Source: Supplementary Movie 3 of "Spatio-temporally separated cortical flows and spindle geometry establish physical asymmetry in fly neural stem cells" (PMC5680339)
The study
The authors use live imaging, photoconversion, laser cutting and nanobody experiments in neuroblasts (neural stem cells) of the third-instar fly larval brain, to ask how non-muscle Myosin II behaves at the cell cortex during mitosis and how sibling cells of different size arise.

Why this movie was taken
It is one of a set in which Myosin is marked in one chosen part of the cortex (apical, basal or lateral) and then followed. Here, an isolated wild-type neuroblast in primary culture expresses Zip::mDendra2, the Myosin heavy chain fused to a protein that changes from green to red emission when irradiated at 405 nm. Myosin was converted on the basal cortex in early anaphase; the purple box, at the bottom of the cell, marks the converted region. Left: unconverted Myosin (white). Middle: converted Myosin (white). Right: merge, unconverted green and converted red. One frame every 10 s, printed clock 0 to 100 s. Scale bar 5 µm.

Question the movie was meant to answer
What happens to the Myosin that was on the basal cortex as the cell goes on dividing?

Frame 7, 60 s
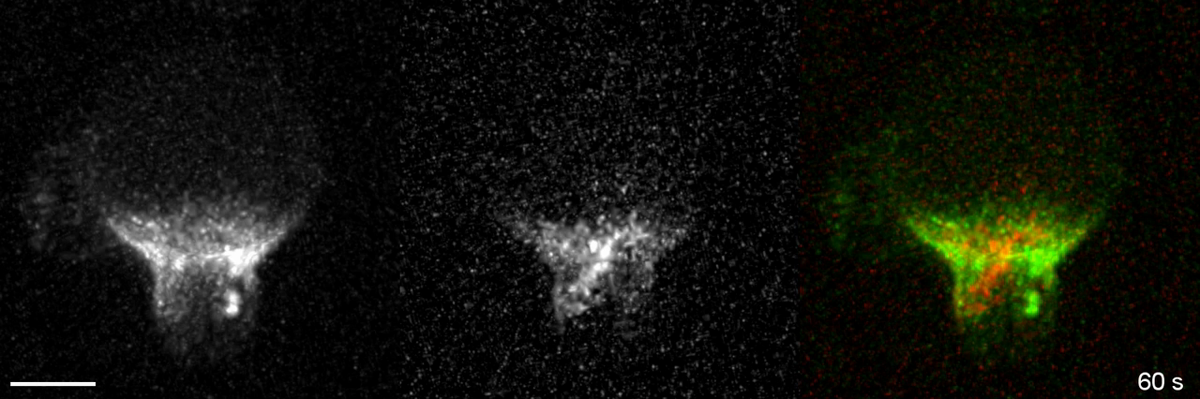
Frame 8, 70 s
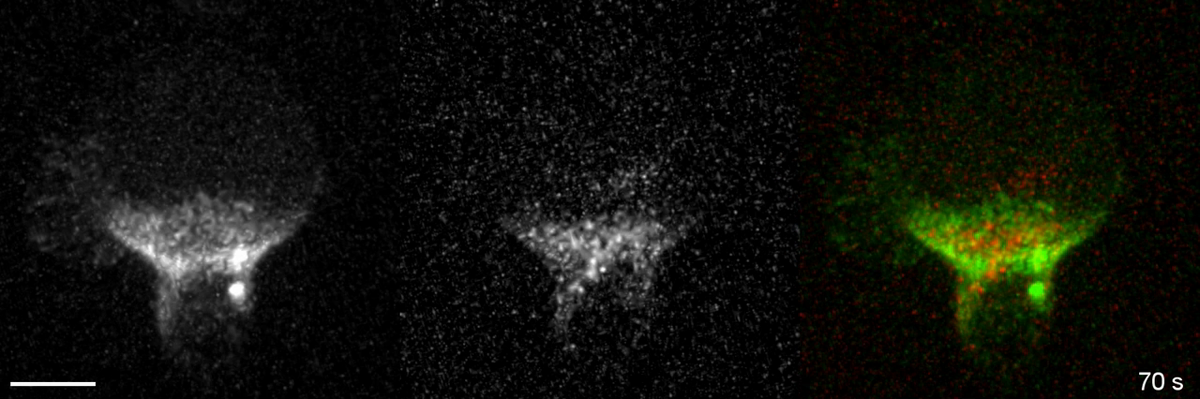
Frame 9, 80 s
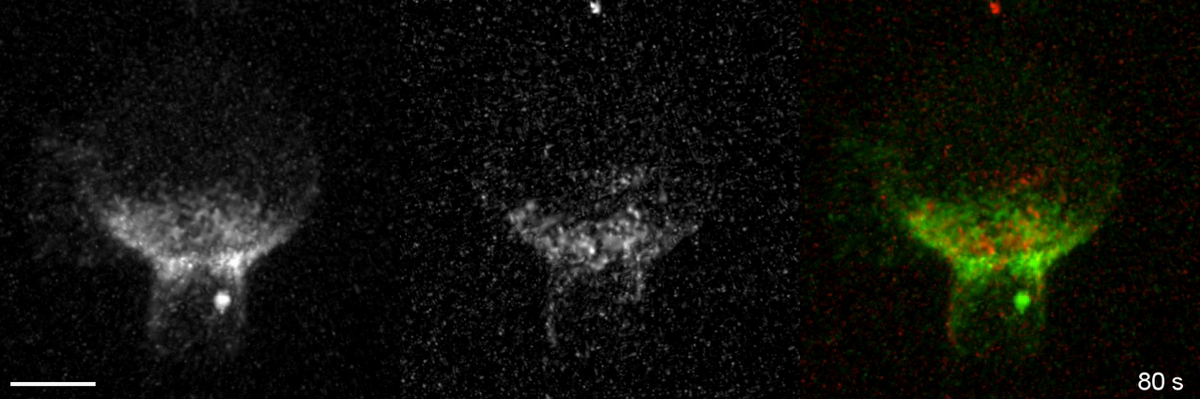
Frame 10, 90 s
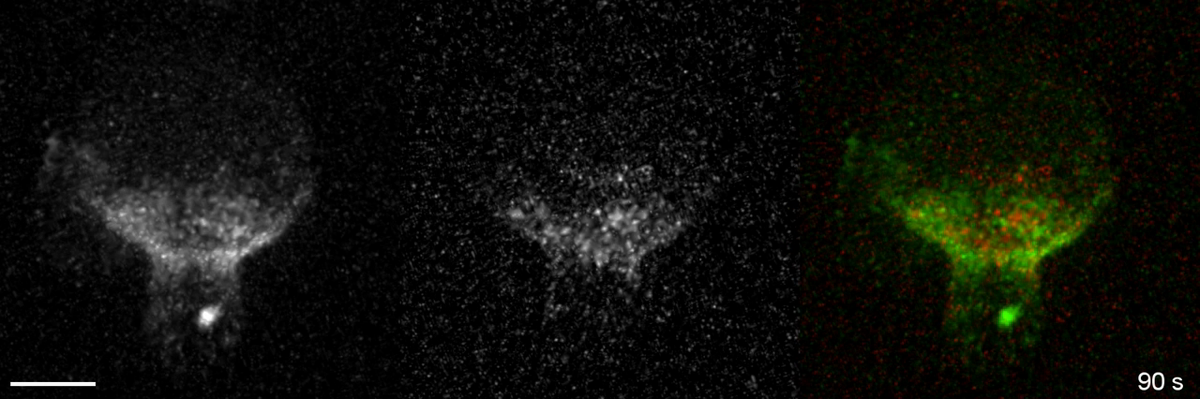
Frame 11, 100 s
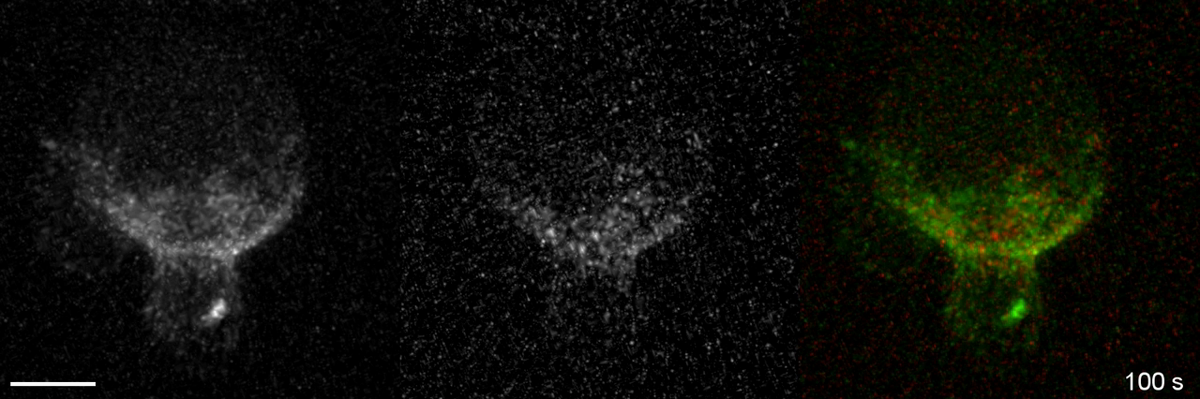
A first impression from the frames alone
Basal-derived Zip ends up mostly on the apical side of the neck instead of in the narrow ring line. Seen: the neck stays at nearly the same axial position from 60 to 100 s. The main converted field moves from bud and band at 60 s to about 1 µm or more apical of the narrowest point by 80-90 s. The neck line itself, especially its two bright lobes at 70-80 s, is richer in unconverted Zip. Inference: basal Myosin may pass through the furrow plane and be handed to the large daughter, so the ring could be built preferentially from lateral Zip. A simple model in which basal Myosin is collected and kept in the ring would not predict this order. Geometry is the main alternative: the base of the large daughter flattens into a tilted shelf, so projected cortex just apical of the ring may look like a separate zone. Release and rebinding could also place Zip there.

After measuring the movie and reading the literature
Basal Myosin ends up above the furrow
In the one cell available, Myosin marked at the pole of the future small daughter moves to the furrow region and in the projected images then lies mostly on the large daughter's side of the neck, but flat images cannot show whether it really passed through the ring.

The tests that would settle this, an unprojected stack, a membrane marker and more basal-converted cells, are not in the files. The substitute I could run, measuring only along the cell's edges, came out mixed: on the right edge the shelf above the neck is redder than the ring in 2 of 5 frames from 60 s, and the left outline failed at 70-90 s. What follows is one cell in projection.

A fly neural stem cell gathers Myosin from both poles into a basally placed furrow. Here the basal pool is marked red. The paper's answer to where it goes is the furrow; the first reader noticed that red later lies on the large-daughter side.

In the projected images that is right. Red and green peak together at 40 s; at 60-90 s red peaks 0.7-1.3 µm apical of green, and the neck corner does not move apically. The red/green ratio, highest in the bud at 40 s, is 0.78±0.07 in the shelf, 0.46±0.05 in the ring and 0.46±0.04 in the bud at 80 s, with the same sign in 3 of 3 column strips and with ±5 px shifts. At equal green brightness the shelf is redder in 4 of 5 frames. Red above the neck grows from 349k to 639k between 20 and 60 s while green falls, so this is not only loss elsewhere. Offset and crosstalk do not explain it.

What counts against a special fate: the final apical share of red, 0.76, matches that of apically marked Myosin in Movie 2, 0.70-0.75. Movie 2's red peak lies basal of green, the opposite order, but its shelf-to-ring comparison flips with the neck row chosen. A minor green maximum coincides with the red peak at 80 s, as a tilted ring could give. Tilt therefore stays at about 0.3.

Fig. 2b shows this cell to 70 s without comment on the side; Suppl. Fig. 2m scores 33 of 33 cells only as restrained at the equator. The nearest known work is Myosin efflux in these cells, where ring-converted Dendra spreads to daughter cortices. What remains new is the basal origin of the label and a possible bias by origin that starts by 60 s, before green is seen spreading at 90-100 s.

Verdict: observation confirmed in projection; apical transfer about 0.5; passage through the ring and a ring built from lateral Myosin are untested, and the ring still contains red.

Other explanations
1. Projection/tilt of an off-centre patch (about 0.3). For: published images are maximum projections; effect strongest in absolute terms in the centre; limb test mixed; red peak coincides with a minor green maximum at 80 s; in Movie 2 a basally placed neck row alone gives a shelf excess. Against: side columns agree at 80 s and ±5 px does not remove it; Movie 2 peak order is opposite; tilt alone does not predict a rise of red but not green apically.
2. Release and rebinding through cytoplasm (about 0.1). For: faint distant red rises from 10-30 s; weak red patch far apical at 70-90 s. Against: main field advances as one front.
3. Faster loss of red in ring and bud (about 0.08). Could sharpen late contrast, as total red falls after 60 s; cannot give the 20-60 s gain.
4. Misregistration, crosstalk, display (under 0.03): checks.
Passive membrane movement is unlikely: basal-converted Gap43 still labels the small daughter at 83 s (Suppl. Fig. 2k).

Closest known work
Nearest: PMC5569077 (passages opened), Montembault 2017, fly neuroblasts. Myosin flows out of the ring into both daughter cortices at mid-cytokinesis; Sqh::Dendra converted at the ring appears on the cortex minutes later. Same: Myosin from the ring region reaches the neuroblast cortex. Left as new: label of basal origin, and a possible shelf-over-ring bias by origin starting by 60 s, in one cell.
PMC10238489 (passages opened): Pbl-B drives this efflux and tunes furrow position; no tracing by origin in passages read.
PMC5680339 (source, opened): basal Myosin reaches the furrow; sorting across it not reported.
PMC6063732 (passages opened): C. elegans cortex is compressed and pulled into the ring; nothing seen in those passages on material passing through.
PMC7546906, PMC9799973: abstract openings only; ring-assembly and polarity flows.

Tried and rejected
Limb-only bands as a tilt test: run, mixed on the right, left outline lost at 70-90 s. Movie 2 matched-brightness and column tests: run, sign depends on neck row (232/240/248), so my earlier statement that Movie 2 lacks the effect is narrowed to peak order. Green maximum as ring marker at 90-100 s: drifts apical of the neck corner, so fixed rows used as well. Red-green outline alignment in the main movie: unusable early, since the patch does not reach the left limb. Granule crosstalk: mask jumps at 60 s and red excess varies from -0.8 to 21, so not used. Thresholded neck width in Movie 2: spoiled by a neighbouring cell. Gap43 movies 5 and 6 not opened; Suppl. Fig. 2j-l used instead.

